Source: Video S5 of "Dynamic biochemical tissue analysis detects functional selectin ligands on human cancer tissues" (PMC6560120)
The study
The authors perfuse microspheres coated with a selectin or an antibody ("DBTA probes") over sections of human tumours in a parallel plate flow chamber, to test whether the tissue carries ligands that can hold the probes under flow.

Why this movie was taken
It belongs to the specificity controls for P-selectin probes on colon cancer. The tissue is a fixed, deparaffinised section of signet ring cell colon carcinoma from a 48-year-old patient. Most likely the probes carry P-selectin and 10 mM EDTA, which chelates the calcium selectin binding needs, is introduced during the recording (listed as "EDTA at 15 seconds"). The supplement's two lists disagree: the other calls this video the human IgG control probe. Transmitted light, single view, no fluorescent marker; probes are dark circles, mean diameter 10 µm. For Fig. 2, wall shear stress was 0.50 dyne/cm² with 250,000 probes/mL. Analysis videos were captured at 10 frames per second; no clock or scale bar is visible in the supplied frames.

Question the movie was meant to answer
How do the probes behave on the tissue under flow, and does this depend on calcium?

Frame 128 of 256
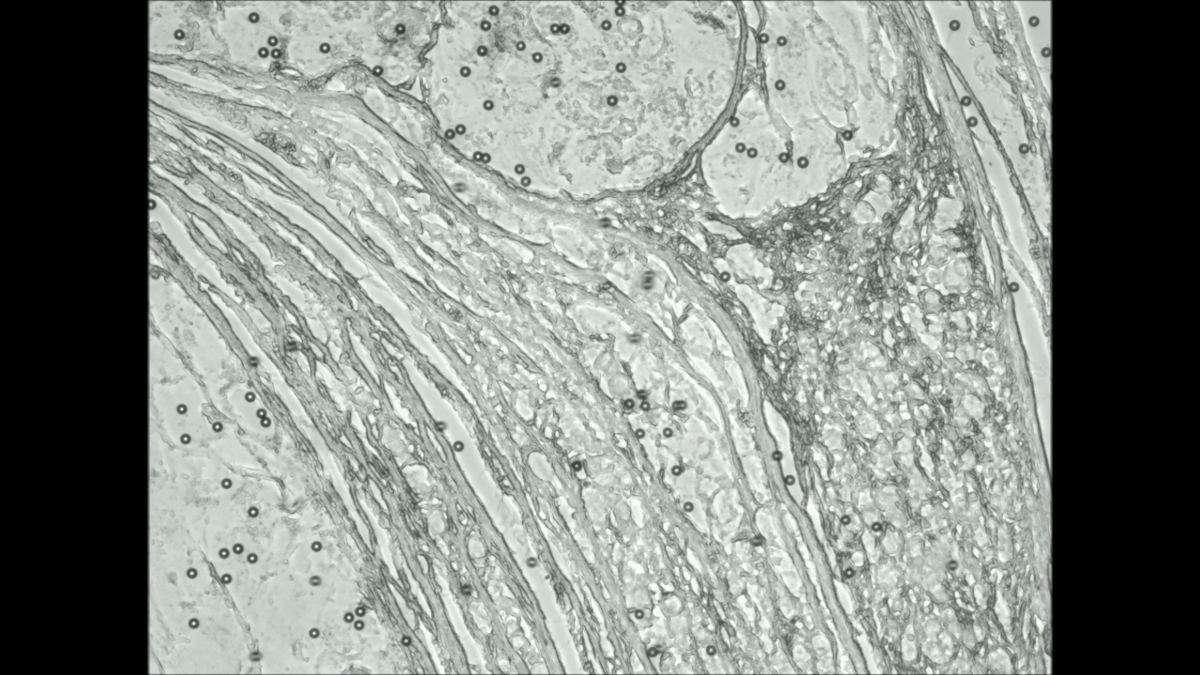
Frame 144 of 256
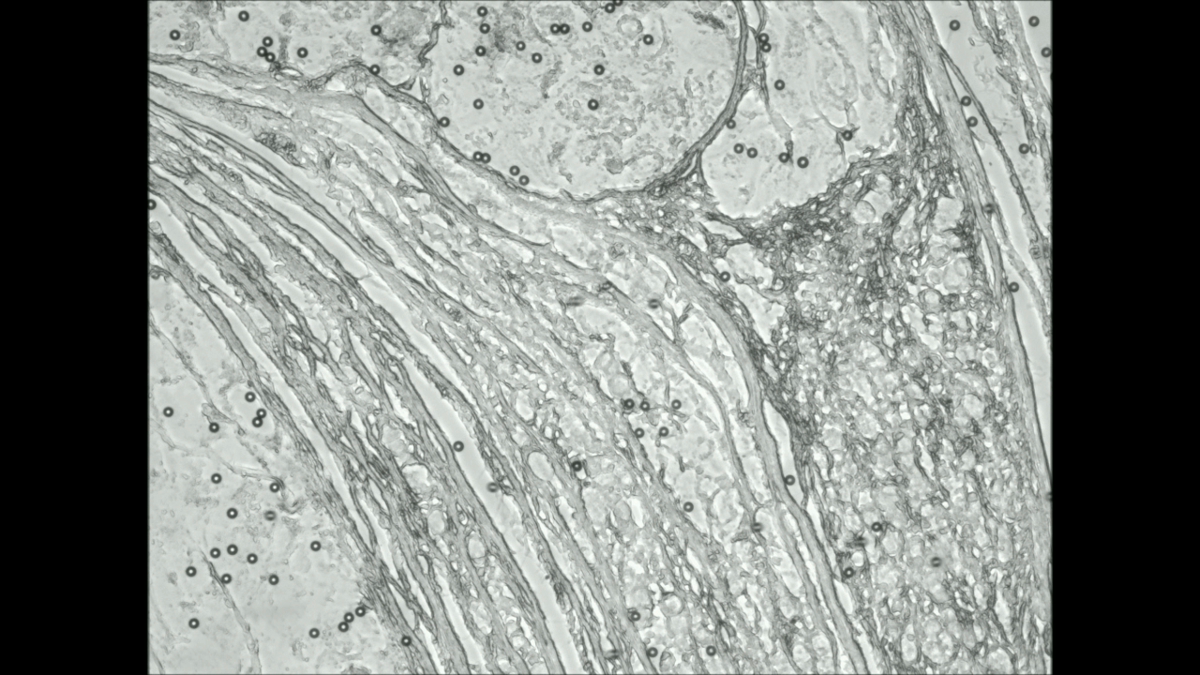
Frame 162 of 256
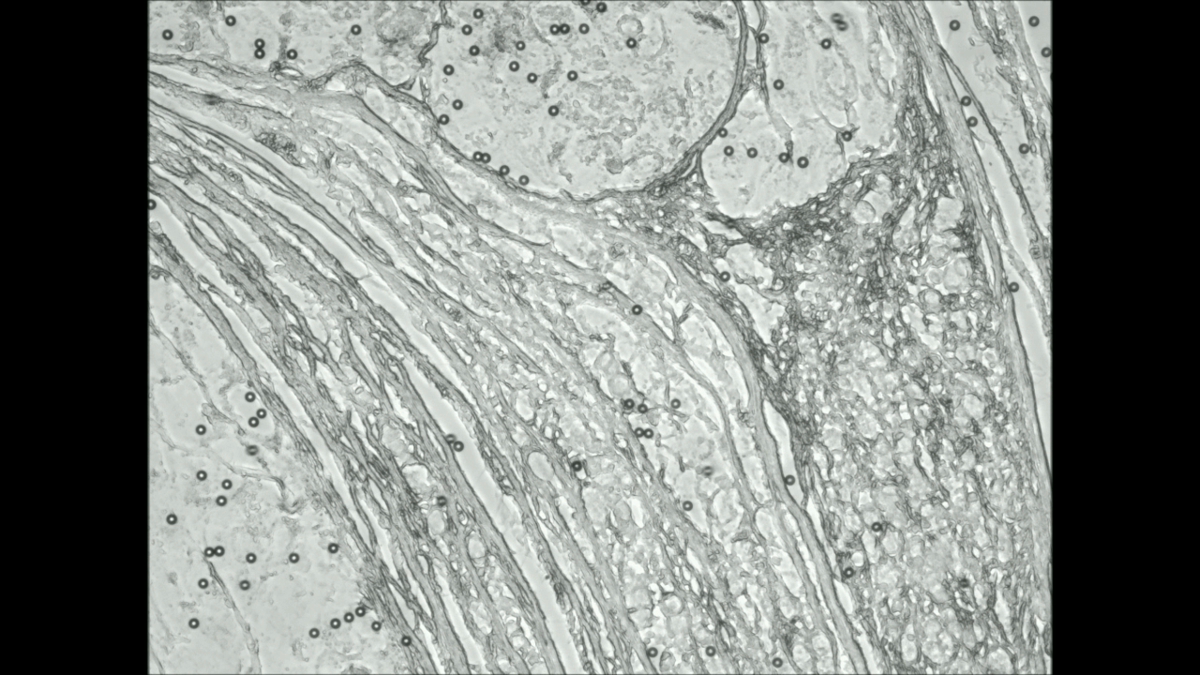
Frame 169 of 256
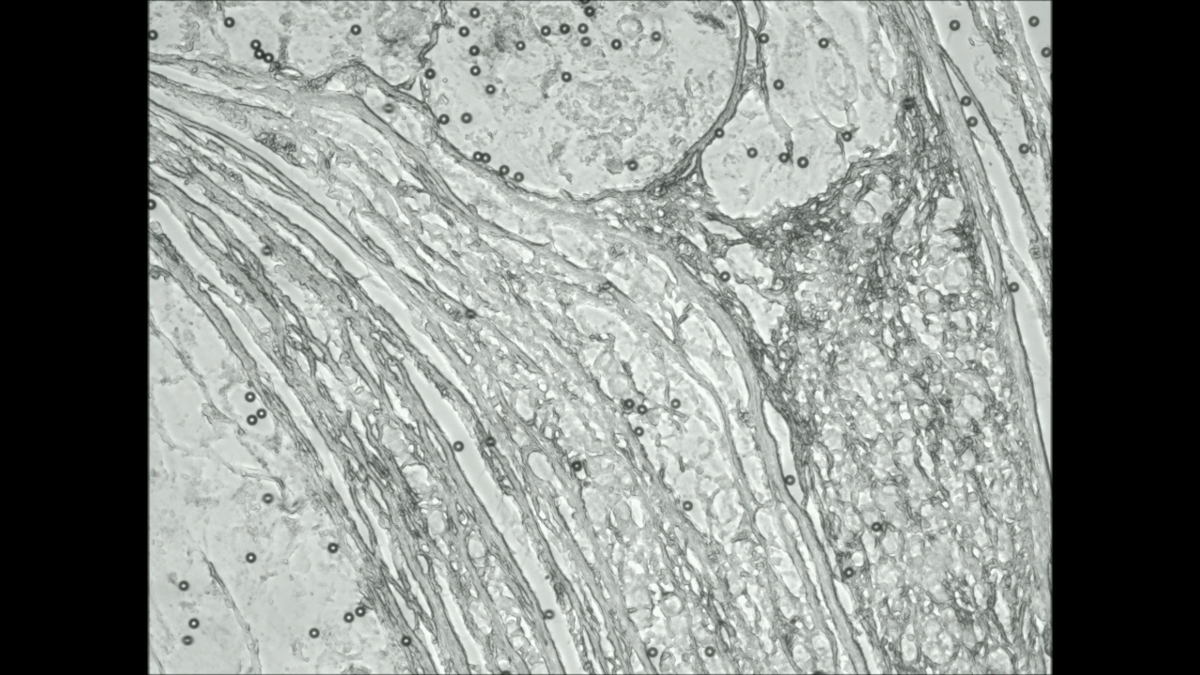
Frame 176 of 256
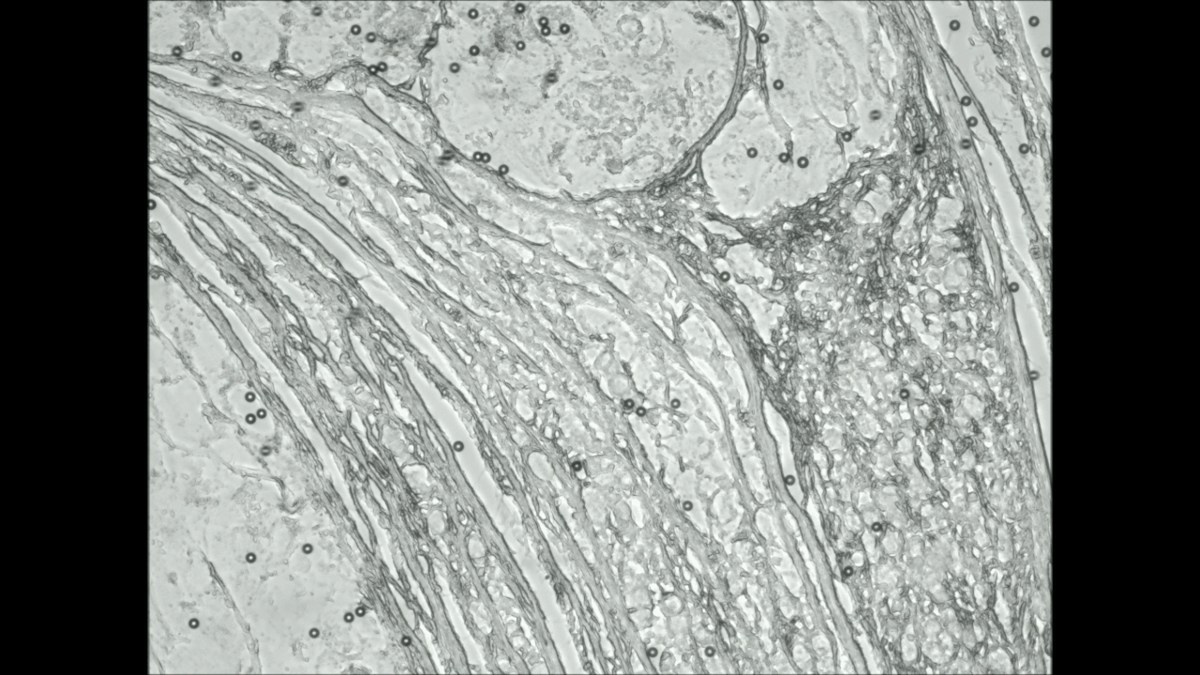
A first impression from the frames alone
Rolling beads speed up in steps before release rather than simply letting go. One bead can be followed in the close-ups from frame 1, through long pauses, to release. By eye, in close-up pixels (bead roughly 12 px wide), it moved about 1-3 px per frame over frames 138-160, then about 5 (160-162), 7 (162-167) and 27 (167-169), and was gone by 175. Two neighbours also sped up: one from about 3.5 to 12 px per frame, the other from about 2 to 7. A stromal bead probably did the same, from about 5 to 15 and then much faster if it is the same bead at 169. A nearby bead kept about 1 px per frame until at least 169, so the response was uneven. Selectin rolling speed depends on how often new bonds form. A graded loss of calcium should therefore speed up rolling before the last bond breaks. The notes describe releases and some faster beads but do not follow this run-up. If it holds, each bead's rolling speed could act as a local readout of falling calcium or of remaining functional selectin.

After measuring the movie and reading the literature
Some rolling beads speed up before EDTA release
In one movie, as a calcium-removing chemical is believed to reach sticky beads rolling on a tumour section, the beads still attached roll faster on average and some accelerate visibly before leaving, but 17 of 30 closely followed releases showed no such run-up.

The decisive tests of cause, EDTA titration and a tracked EDTA front, cannot be run on this movie, and one test came out against the single-bead claim: an accelerating run-up was seen in 8 of 30 strict releases during EDTA and in 5 of 14 spontaneous releases in Video S4, the same field without EDTA. A looser count agrees, 15/42 against 7/24, p=0.79. Seventeen of the 30 showed no intermediate frame.

What is real is narrower. P-selectin beads on tumour mucin roll in pauses and dashes. In the rounded pool several in-focus beads visibly accelerate from about 1 px/frame to several, then to 20-30. The likely lead bead averaged 1.0, 1.8 and 4.4 px/frame, briefly slowed to 2.1, and then made steps of 21-27. The reader's values for the two neighbours are reproduced; the stromal bead was not tracked.

The attached population also speeds up. Excluding steps above 6.2 px/frame, mean speed in open mucin was 0.52 +/- 0.07 in control windows, at most 0.69, and 0.73, 0.83 and 0.91 in successive S5 windows between frames 146 and 168. The number attached was 43 at frame 160 and 5 at frame 190, while S4 stayed flat. The early part of this rise is small: another linker placed it only at frames 161-168, and paired survivors did not speed up (6/12 up). Free beads did not move faster, so a flow surge is excluded.

Dashes changed most. Four before EDTA all re-arrested; 10 of 20 did in S4; none of 17 counted during EDTA did. Some of the 17 are pieces of one bead, loss includes tracker loss, and one bead almost stopped for two frames before running on. The contrast is strong but not absolute.

Steps of 15-35 px/frame fit my estimate for freed beads skimming the wall, and exceed the paper's rolling limit, about 6 px/frame here. They should not be called rolling.

Falling calcium that reduces bond formation is the best explanation, but neither calcium nor bonds were measured. The passages and figures read in the source (Figs 2, 3) use EDTA only as an adhesion control. The nearest opened paper, on L-selectin beads, reports loss in EDTA but no run-up in the passages read. What is left as new is a population speed-up during EDTA arrival in one movie. A single bead's speed is not supported as a local calcium readout.

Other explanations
1. Skimming of freed beads, for the 15-35 px/frame steps only (about 50%). My estimate for a freed bead near the wall at 0.5 dyne/cm2 is about 140-165 um/s, roughly 15-20 px/frame (pixel size estimated from bead size); there is a secondary motion peak at -18 px/frame at f169-192. The paper's rolling rule (ten times slower than free probes) sets about 6 px/frame, so the 27 px/frame step is not rolling. Does not explain the capped-speed rise.
2. Ordinary stop-start rolling picked by eye (about 20% for the whole finding; likely for the shape of each single run-up). Supported by the per-release counts above; against it are the population speed and the fast-phase rate.
3. Flow surge at EDTA switch (<3%): free-bead speed did not rise.
4. Less ligand at those positions (about 5%): S4 in the same field shows no rise at these frames, but a position-matched test was not run.
5. Track swaps (<5% for the core): frames show the acceleration directly; some long fast tails do join beads.
6. IgG probes, as one supplement list says (<3%): S5 beads roll and leave at 15-19 s; S6 shows control behaviour.

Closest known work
Nearest opened: PMC5345883 (passages), the same method with L-selectin beads on colon cancer. Same: rolling velocity measured (against shear), EDTA as control, and an EDTA movie whose legend says adhesion was abolished after 18 s. Left as new: bead speed followed during EDTA arrival, with a same-field control.
PMC6560120 (source, passages opened): same movie and stop-start rolling; no speed during EDTA.
PMC3823987 (opened by keyword): no match.
Abstracts only: PMC4928115, single tether breakage gives a forward microjump of neutrophils; PMC5663538, rolling persistence falls at low P-selectin for metastatic cells.
No searched paper was seen to plot bead speed during EDTA arrival; the search covers open abstracts only. That fewer bonds give faster rolling is established knowledge, from memory.

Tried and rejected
Against the reading or inconclusive: paired speeds of survivors not significant at any window, e.g. 6/12 and 5/11 up; tail length per release no different from S4 (p=0.89) or pre-EDTA (p=0.20); run-up unrelated to release time; unlinked four-frame runs gave 51 (reverse null 10) at f161-176 but S4 without EDTA gave up to 65 with about 1.7 times the detections, so it did not separate them. A linker limited to 13 px/frame lost the fast phase and was replaced. Releases were earlier in the left pool than the top (mean f166 vs f175, n=9 and 21, p=0.007), not pursued.
Needed but not run: position-matched speed test, tracking of the stromal bead, hand-checked re-arrest counts. Cannot be run here: EDTA titration, dye front, repeat EDTA movie.

